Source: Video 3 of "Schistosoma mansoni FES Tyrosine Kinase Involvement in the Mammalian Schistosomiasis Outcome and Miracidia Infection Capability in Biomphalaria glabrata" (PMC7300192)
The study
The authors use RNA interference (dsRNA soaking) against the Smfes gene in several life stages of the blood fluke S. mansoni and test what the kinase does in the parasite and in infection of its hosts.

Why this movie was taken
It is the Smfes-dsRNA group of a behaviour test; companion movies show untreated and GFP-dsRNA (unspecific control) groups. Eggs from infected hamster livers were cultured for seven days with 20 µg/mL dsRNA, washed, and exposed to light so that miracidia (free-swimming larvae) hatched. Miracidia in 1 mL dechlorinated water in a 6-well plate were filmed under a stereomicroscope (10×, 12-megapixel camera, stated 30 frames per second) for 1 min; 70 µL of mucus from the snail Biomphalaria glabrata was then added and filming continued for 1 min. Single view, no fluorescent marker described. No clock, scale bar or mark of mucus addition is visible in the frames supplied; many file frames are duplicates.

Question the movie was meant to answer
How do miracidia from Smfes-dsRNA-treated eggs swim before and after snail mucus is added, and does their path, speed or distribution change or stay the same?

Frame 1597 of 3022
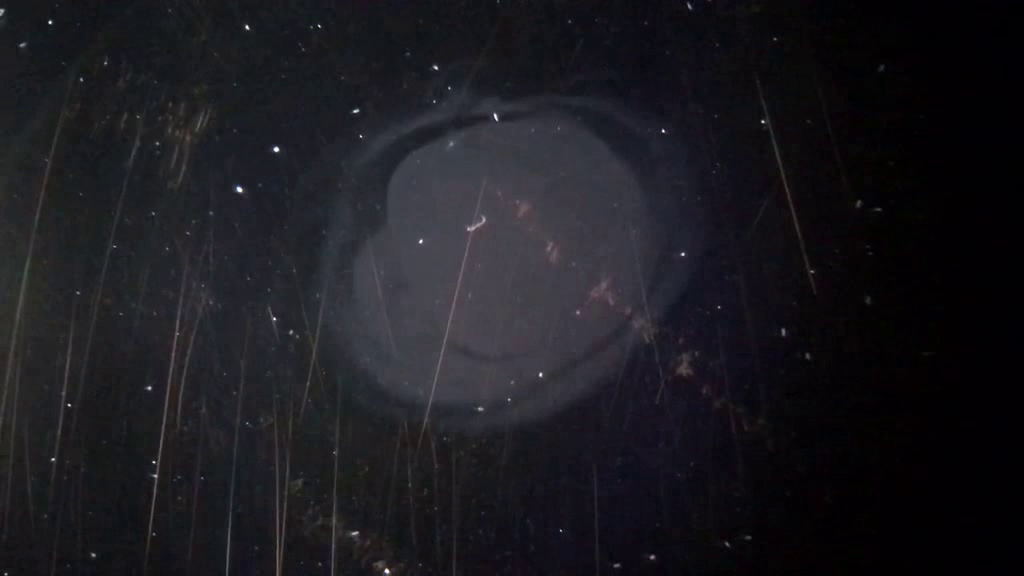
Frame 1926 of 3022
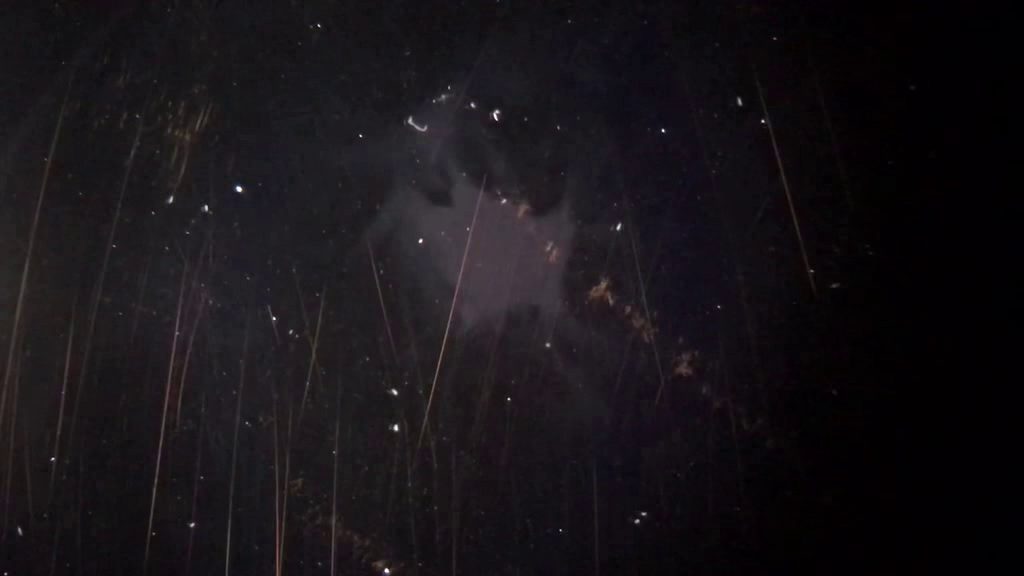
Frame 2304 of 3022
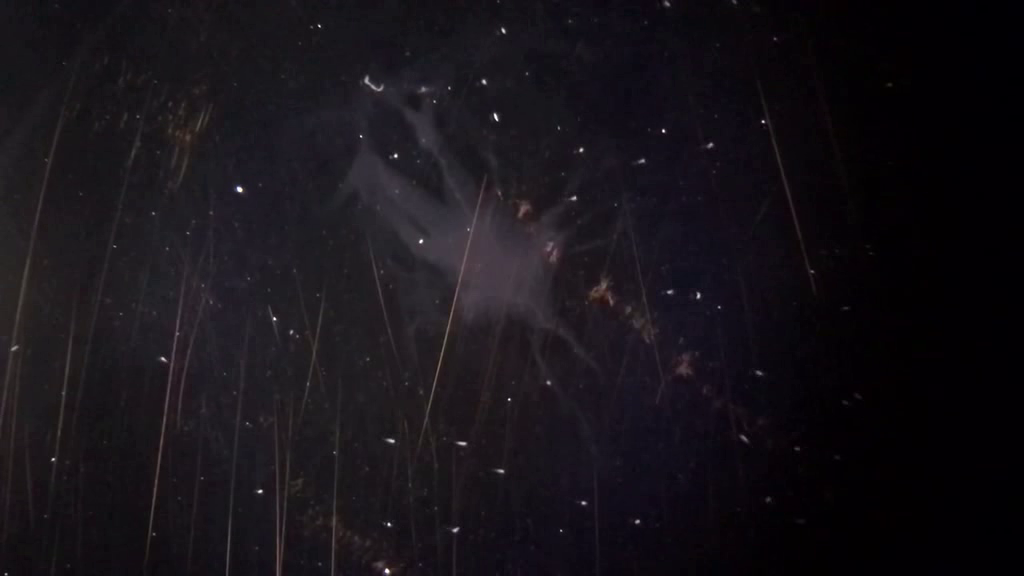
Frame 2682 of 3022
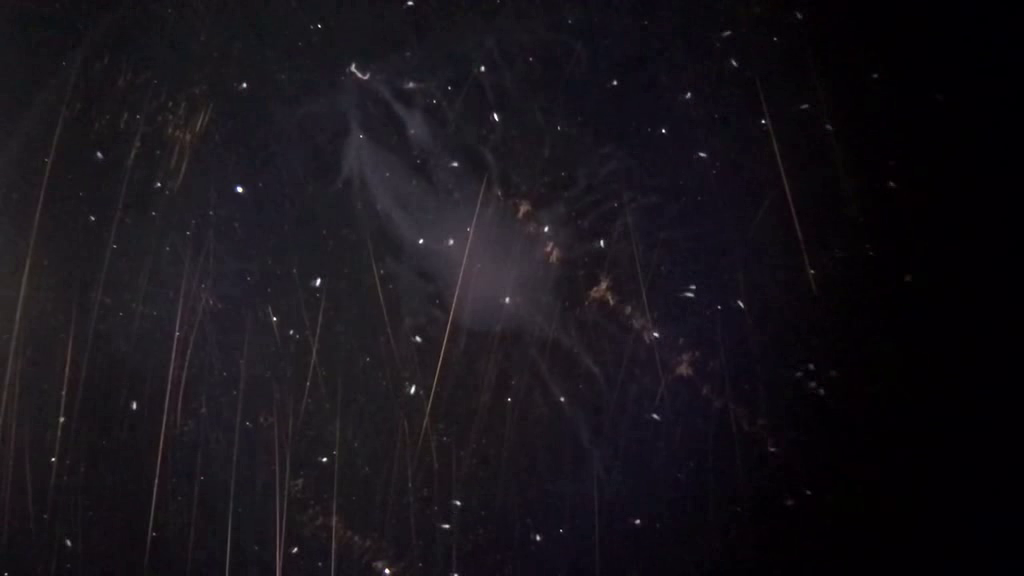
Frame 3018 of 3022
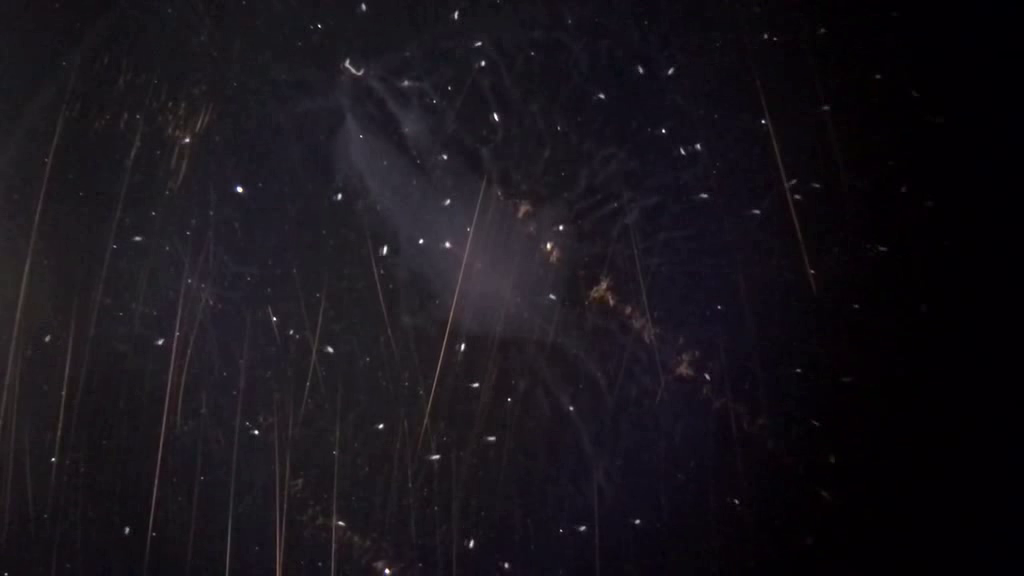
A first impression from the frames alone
Larvae slow and turn far from the visible mucus. The notes' tracking finds slower swimming and more large turns away from the patch as well as in it, lasting to the end. Inference: soluble cue may have been spread by the wide early sheet, leaving an invisible field larger than the remaining gel; the sheet's first footprint is much wider than the later patch. Mechanical disturbance, or light changes as the pipette crossed, could also change swimming, and no water-only addition was filmed.

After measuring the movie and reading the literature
Knockdown-labelled larvae slow far outside snail mucus
After snail mucus is dropped into the dish, parasite larvae in the one gene-silenced movie swim at about half speed and turn sharply more often even well away from the visible mucus, as in both control movies, although the paper says most silenced larvae did not change.

Miracidia find snails mainly by a kinetic rule: in snail cue they slow and turn more, and so tend to stay near the source. The question was whether larvae in the Smfes-knockdown movie do this only in visible mucus or across the dish.

First, what could not be tested. There is no water-only drop, no dye and no transfer to clean water. So the cause of the change is inferred from timing and from published work, not shown here.

The observation holds. Before mucus, larvae crossed the field almost straight at about 25 px per step. Afterwards, more than 100 px outside the first mucus outline, median speed was 12.7 [11.0-14.5]. Counted by time, 9 of 9 later blocks were slower than all 12 earlier blocks, one of them only just. Five tracker settings agree. The far group is mixed: about half the tracks are below half speed and a quarter are still fast.

Turning needs a narrower statement. Sharp turns rose from 0.07 to 0.24 of far steps, above every earlier block in 8 of 9. At matched speed, however, extra turning is clear only among the fastest swimmers (0.016 to 0.087). At lower speeds it is not, so much of the rise accompanies slowing. Far paths are kinked, not tightly looped.

Both control movies, 2 of 2, show the same far slowing, with ratios of 0.46 and 0.43 against 0.44 here. This is therefore not a knockdown effect. It conflicts with the paper's sentence that most knocked-down larvae did not change. But it is one movie against pooled data, transcript was still about 0.56 of control in eggs at day 7, and a file mix-up cannot be excluded. Accumulation was nominally weaker here, as the paper reports, with overlapping intervals.

The proposed explanation, soluble cue spread by the wide early sheet, is only partly supported. Larvae are slowest inside that footprint (6.7). Outside it there was no decay with distance, no arrival front in two of three movies and no inward bias in speed switches. A persisting state after an early mucus encounter explains the far larvae nearly as well. Passing shade is unlikely, on six tracks; a disturbance from the drop remains possible.

Conclusion: a real slowing across the filmed field in three movies, a new case of a response known from Wang et al. What is left as new is its reach beyond the visible gel and its presence in the knockdown-labelled movie. A 70 uL water drop, a gel-free soluble fraction and transfer to clean water would decide between the explanations.

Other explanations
1. Persisting state after an earlier mucus encounter. For: about 10 naive steps cover 250 px, so most far larvae could have met mucus; fast and slow larvae coexist; within-track variance is 30% of the total; no distance decay or inward bias. Against: speed switches in both directions far from the patch (31 up, 41 down, >100 px). About 35%, nearly as good as the field.

2. Mechanical disturbance, dilution or other non-specific effect of a 70 uL drop. For: same timing; no water-only movie. Wang et al. saw small non-specific changes in speed and turning with a 2 uL addition, but no significant tortuosity change. Against: still slow in the last block of all three movies. About 15%.

3. Light. Against: speed held while the pipette darkened the frame, though on only 6 tracks. Background stayed about 20% brighter afterwards. About 3%.

4. Ageing. Against: stable before-blocks, then a step. Below 2%.

5. Tracking or drift artefact. Against: five settings agree; crops show larvae. Slow smooth drift does occur soon after the drop, so only frame 1921 onward is used. Below 3% for speed; higher for turning, because slow steps inflate angles.

For the conflict with the paper specifically: a swapped file, an unrepresentative movie or incomplete knockdown. Fig. 7 shows about 0.56 of control transcript in eggs at day 7, the day used. None can be tested in the pixels.

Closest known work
Nearest: PMC6358113 (opened), Wang et al. 2019, the model for this assay. Same: mucus changes velocity and turning; an active fraction and P12 lower speed and raise turning and tortuosity, down to 1000x dilution. Differs: 2 uL cue; movement ends up strictly inside the application zone; no map against distance from visible gel; no knockdown.

PMC12704881 (opened), 2025: snail water raises heading variance and lowers directional persistence; without pre-diffusion the gradient expands during the experiment. Differs: agarose sources, no gel, no knockdown.

PMC7300192 (source, opened): same movies; controls slow, knockdown said not to.

Left as new: slowing >100 px outside the first mucus outline, measured in 3 of 3 movies, including the one labelled knockdown.

PMC7369018: keyword read returned no match, so not effectively read. PMC9589101 and PMC3040701: listed only.

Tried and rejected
- 18 px link gate: lost naive fast larvae; replaced.
- Outward-moving slowing front: hinted by bins; track level p=0.43, 0.32, 0.03.
- Inward-slowing bias: apparent in a check, gone outside the disc (102 of 185, p=0.19).
- Distance decay outside the disc: not found.
- Turning independent of slowing: only in the fastest speed class in the main movie. The same class rises in both controls (0.009 to 0.055; 0.019 to 0.167).
- Tight circling far away: not supported, straightness 0.966.
- Early drop in tracked larvae (about 21 to 7-9 per frame, then back): not interpreted.
- Stage shift of 12 px (GFP) and 8 px (untreated) makes their zones approximate.

